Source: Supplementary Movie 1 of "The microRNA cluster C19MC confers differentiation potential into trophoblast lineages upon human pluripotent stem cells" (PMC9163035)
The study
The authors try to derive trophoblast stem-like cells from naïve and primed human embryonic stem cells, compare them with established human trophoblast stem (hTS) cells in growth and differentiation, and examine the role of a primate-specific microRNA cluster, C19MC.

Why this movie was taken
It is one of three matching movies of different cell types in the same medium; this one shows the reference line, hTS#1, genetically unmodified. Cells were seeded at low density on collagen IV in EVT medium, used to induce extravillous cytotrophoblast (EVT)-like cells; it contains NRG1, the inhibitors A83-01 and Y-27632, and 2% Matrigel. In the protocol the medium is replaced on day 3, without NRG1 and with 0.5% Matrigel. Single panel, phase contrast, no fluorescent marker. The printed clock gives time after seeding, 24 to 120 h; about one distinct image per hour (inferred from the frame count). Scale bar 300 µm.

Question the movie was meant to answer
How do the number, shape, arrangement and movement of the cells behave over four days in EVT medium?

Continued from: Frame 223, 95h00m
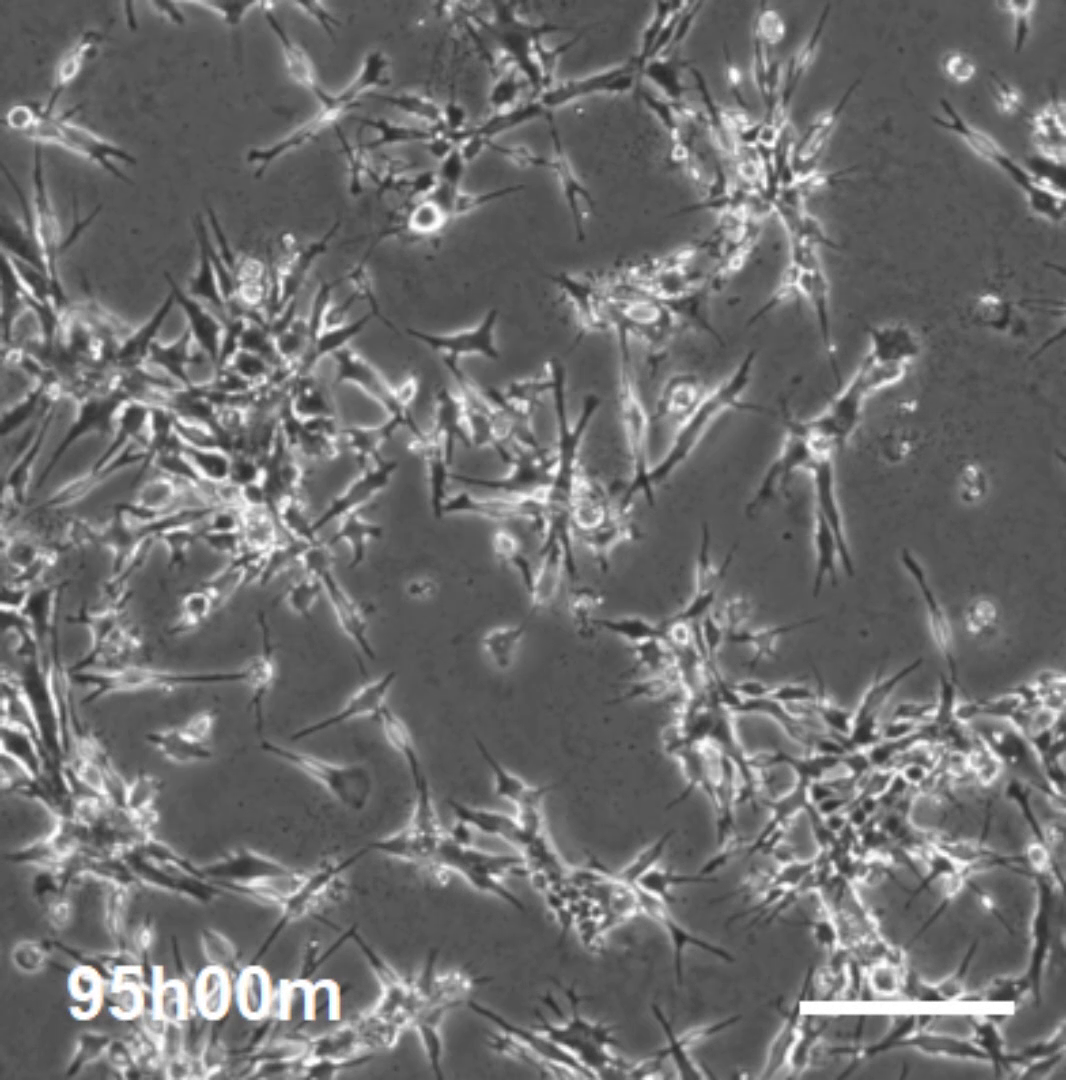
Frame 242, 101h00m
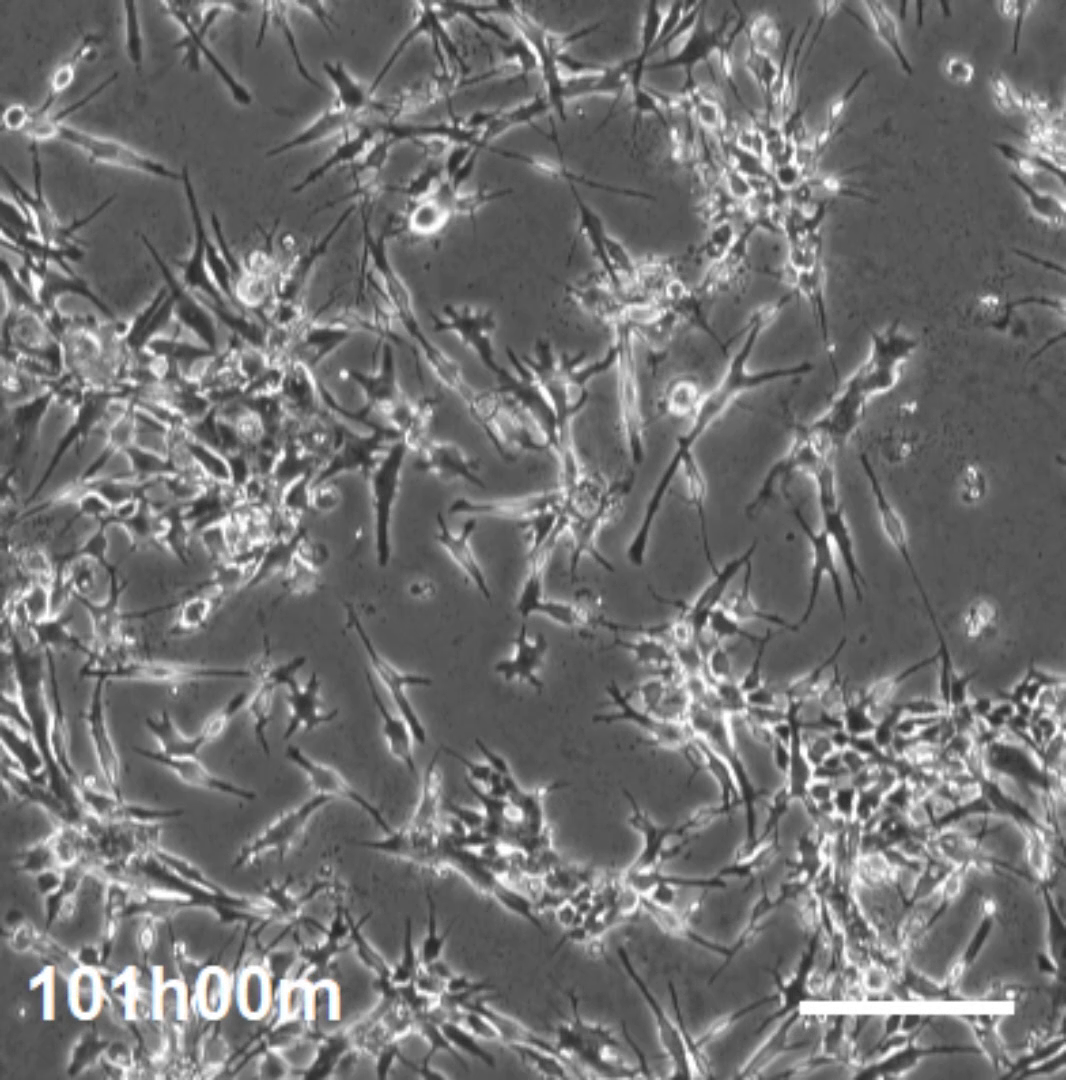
The trophoblast cells keep dispersing by crawling, and now show how they detach: the front and body advance while the rear is slow to let go. A small star-shaped cell separates from the left island and travels about 140 µm by 101 h, roughly 23 µm/h, changing between star and spindle. A spindle leaving the lower-right island moves steadily, about 160 µm in 6 h or 26 µm/h, while drawing out a thin tail still anchored at the island's edge. ROCK inhibition probably leaves protrusion intact but weakens the contraction that releases the rear, yet here the anchored tail does not slow the cell.

Dispersal remains reversible. Another spindle frees itself from the left island's lower edge by 98 h and lies beside a neighbour by 101 h, while that neighbour's former partner turns star-shaped and meets a different spindle.

The broad lamella I took as evidence of crawling had collapsed by 96 h, so that polarity was brief. In the lower central network, a spindle that rounded at 95 h is two-lobed at 96 h and two narrow bodies lie there by 97 h, probably a division, so cells go on proliferating as they scatter.

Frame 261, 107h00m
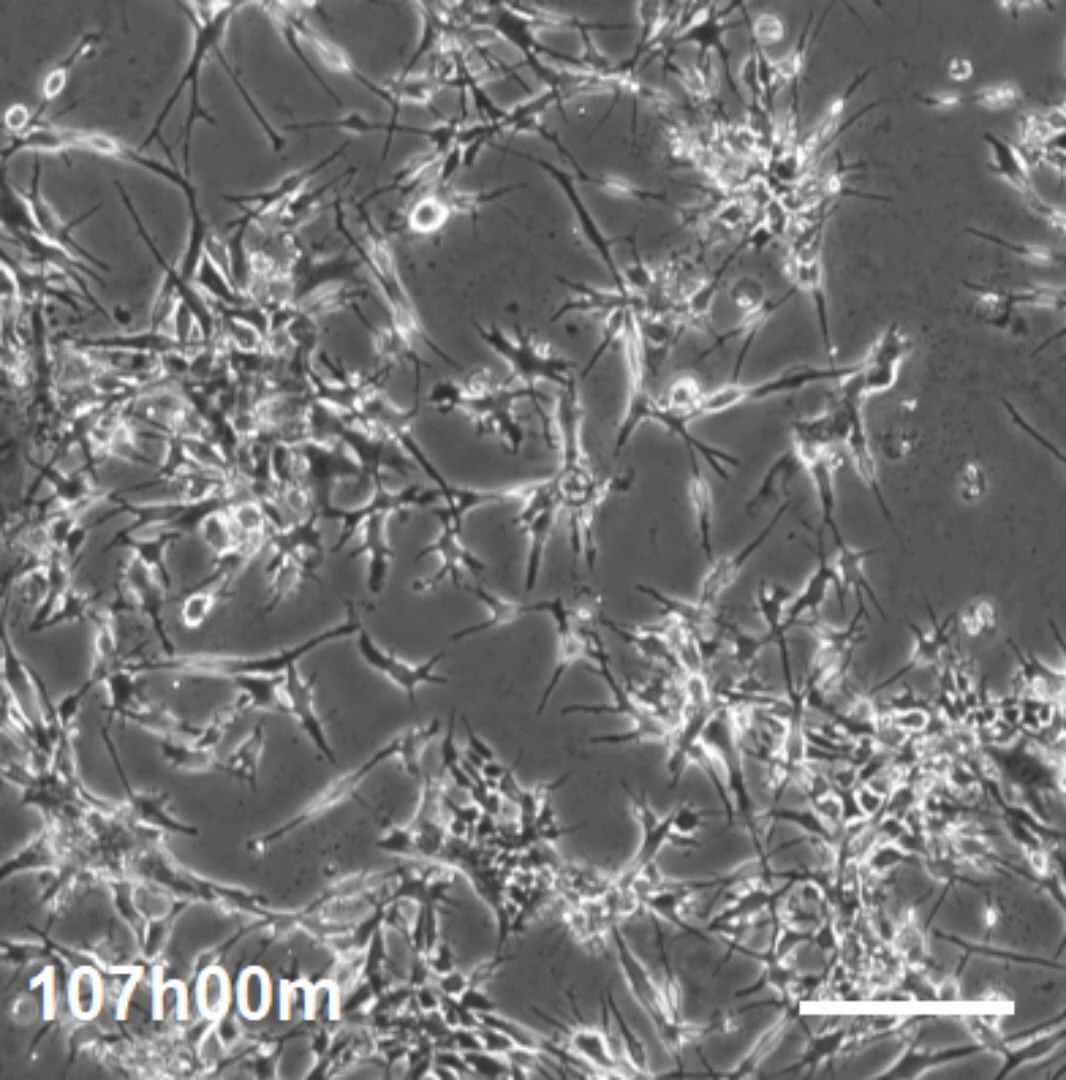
The trophoblast cells still round up and re-spread between bouts of crawling, probably including mitosis. Below the left island, a spindle in the small migrating group shortens and brightens by 103 h, is a smooth ball at 104–105 h and has flattened by 106–107 h. Its brief rounding and recovery fit mitosis better than death, but two daughters cannot be distinguished. The body pressed against it is not a sister cell: it is a granular remnant, probably of a dead cell, that had lain just ahead of the spindle and was pulled about 65 µm as the cell drew back. That displacement shows that the cell still exerts considerable traction despite ROCK inhibition.

Dispersed cells are also rebuilding bridges. A tapered cell at the left island's edge becomes multipolar by 104 h, and by 107 h it and its neighbours join the lower central network. Near the rounded cell, a spindle and its neighbour form a long arm that reaches a formerly separate cell, while the large branched cell spans to the right-hand bundle. Dispersal and reconnection therefore run together, probably through transient adhesions and Rac-driven protrusions.

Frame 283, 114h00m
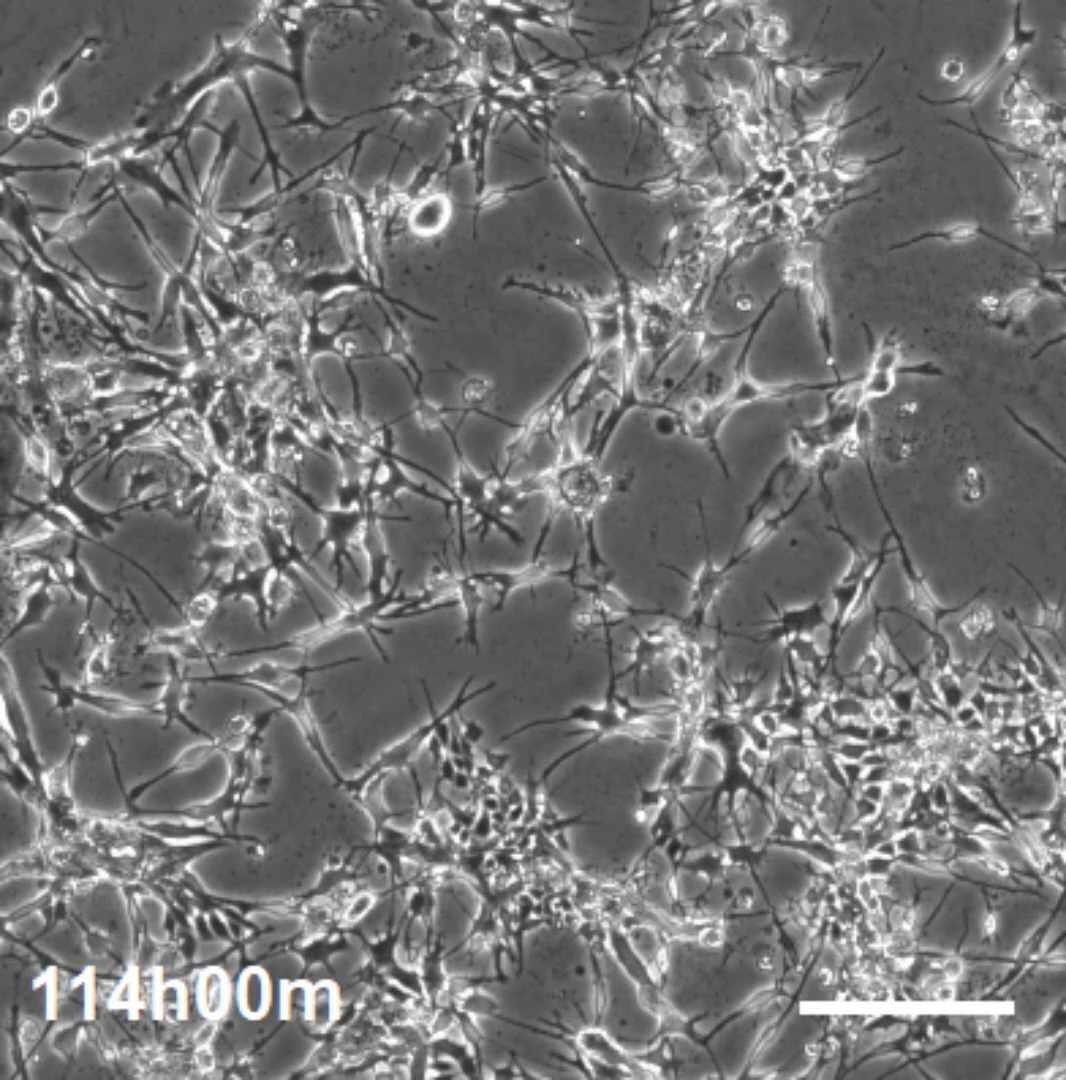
The trophoblast network is reorganising rather than growing steadily, as cells pull loose from one contact and bridge to another, and the area they cover stays near 60%. The long spindle left of the lower central island holds its rear at 108 h, then draws it forward about 150 µm by 112 h while its front advances less. Rear release is therefore not blocked, as my emphasis on weak contraction implied; adhesion turnover, elastic recoil or residual myosin activity could supply it. Another cell's arm meets its new rear by 114 h.

Star-shaped cells between the left island and centre move over to the central network, abandoning a granular, probably dead body. Below, cells align into a chain of over 500 µm that ties the left island to the centre by 114 h, while the island opens into a looser mesh. A new arm also joins the right-hand bundle to the lower-right island.

One large, bright cell above the centre has been round at the same site since about 66 h, some 48 h, and has roughly doubled in width without dividing. Arrest, polyploidy or swelling before death could explain it; such long rounding is not ordinary mitosis.

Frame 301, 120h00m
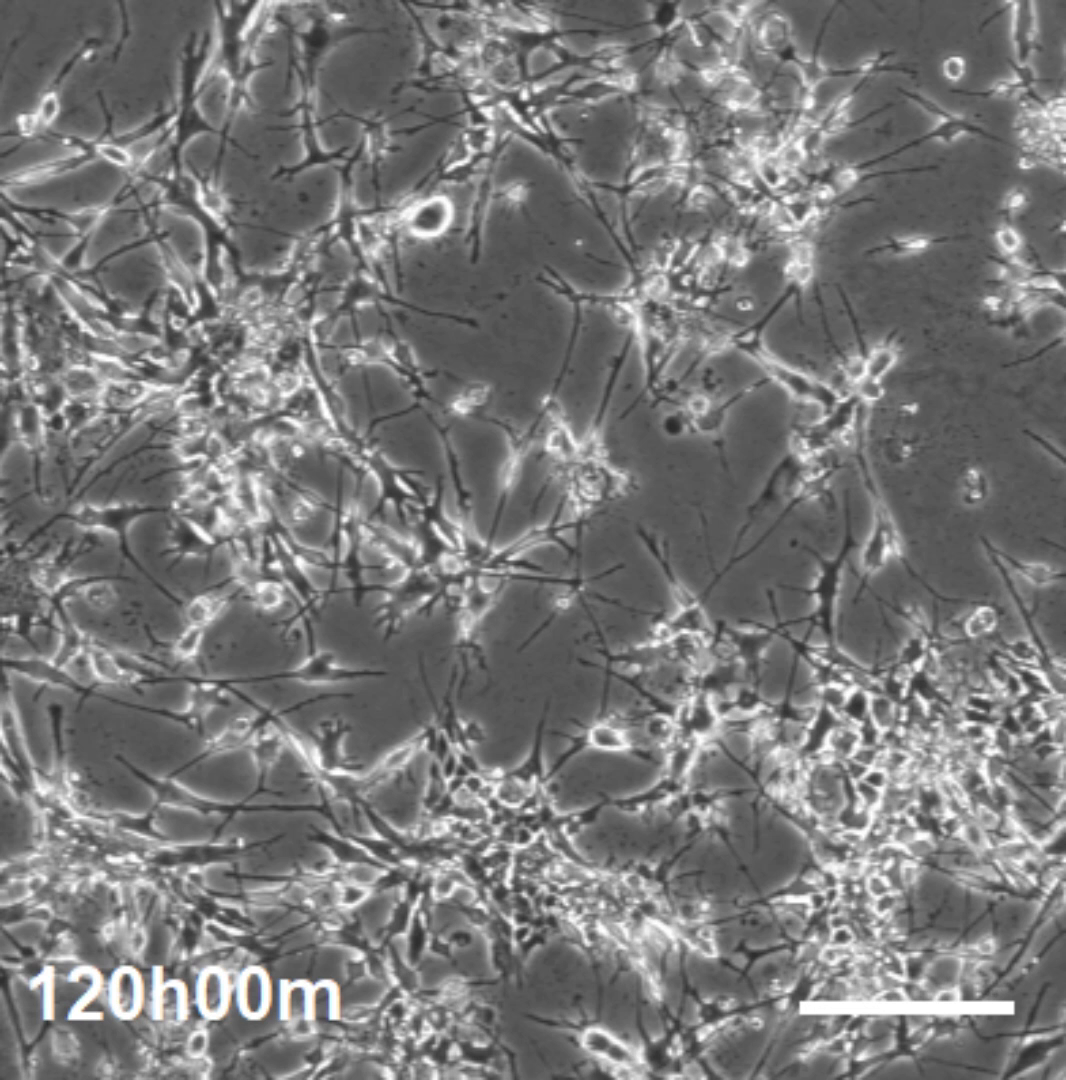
The trophoblast cells end the movie as a crowded but still fluid network. The long chain that tied the left island to the centre breaks at about 117–118 h, so it was a short-lived bridge rather than a lasting structure. Its cells gather with their neighbours into a spiky cluster between the left island and the centre, while a spindle that had lain parallel to the chain stays behind, trailing a rear process about 250 µm long. To the right, the large branched cell draws its body toward the bundle, while the cell bridging to the lower-right island shifts about 75 µm back toward that bundle. Both suggest the cells retain enough traction to shorten bridges despite ROCK inhibition.

In the left island's core, tapered cells give way to a bright, granular mass, probably from piling up, rounding or local death. The large rounded cell has now stayed round for about 54 h without dividing, ruling out ordinary mitosis.

Over four days, sparse cells became dense, elongated, motile islands without a lasting compact epithelium. This fits EVT-like change, but HLA-G staining would be needed to confirm identity.

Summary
Human trophoblast stem cells in EVT medium had to grip the matrix, polarise and weaken their mutual adhesion. Integrin–matrix traction, TGF-β-family and ROCK inhibition, and early NRG1 probably supported this, but the movie tests none of them individually. At 24 h, most cells were single and rounded, with a few spindles. Through 49 h they spread asynchronously and reversibly, some only after 40 h, and met mainly by their tips. By 62 h they had gathered into larger islands, and the first probable divisions appeared at 53 and 60–61 h. From about 64–74 h, dark, tapered cells emerged from the left-hand sheet as islands expanded and merged, partly because loosening exposed cells already packed there. From about 72 h, and more often after 80 h, individuals and transient streams left, travelled and rejoined, at roughly 11–26 µm/h. Further divisions were seen at 68 h, at 77–86 h and probably at 88–97 h, while cells in the upper group rounded and fragmented at 76–84 h. By 120 h, crowded islands, thin branched arms and short-lived bridges filled much of the field, while bright, granular regions suggested piling up or local death.

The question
The movie answers this largely. Shape and arrangement are clear: rounded single cells and simple spindles at 24 h become spiky islands by 62 h, tapered and multipolar cells by 87 h, and a dense, open network at 107–120 h, without a lasting compact epithelium. Movement is clear too: cells crawl, detach and exchange partners, increasingly after 80 h. Cell number rises, since rounded cells repeatedly give way to two cells. The area occupied, counting halos, grows from about 7% at 24 h to 15% at 48 h, 32% at 72 h and 63% at 112 h, then levels off. Late attachment, entry from outside the field, overlap and death still prevent a count or division rate. In the matching movies, hTSL cells of naïve origin build a similar, sparser network, whereas those of primed origin stay isolated and fail to spread, so this medium alone does not make every line spread and expand. Without HLA-G, the movie cannot establish EVT identity.

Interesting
1. A large, bright cell in the upper central group stays round at one site from about 66 to 120 h, some 54 h, while widening from about 36 to 65–70 µm, halo included. It could be arrested, polyploid, swollen and dying, or a small compact cluster. EVTs do become tetraploid in the placenta (PMC6200260). Confidence in persistence and enlargement is high, in cause low. Live DNA and viability dyes would test this.

2. Several cells of the upper group rounded at 76–78 h and fragmented by 80–84 h, beginning a few hours after the scheduled day 3 NRG1 withdrawal. Lost survival signalling could contribute, since NRG1 suppresses apoptosis in trophoblast explants (PMC4712818), but crowding or local damage could do the same, and some cells died earlier. Confidence in the event is high, in cause low. Caspase imaging with and without NRG1 after day 3 would test it.

3. Thin, branched arms become common late, yet cells still draw in their rears, and one cell pulled an adherent remnant about 65 µm. ROCK inhibition may shape the arms independently of EVT fate, with residual myosin activity or elastic recoil driving retraction. Confidence in the behaviour is high, in mechanism low. Y-27632 washout with actin and myosin imaging plus HLA-G staining could separate shape from fate.

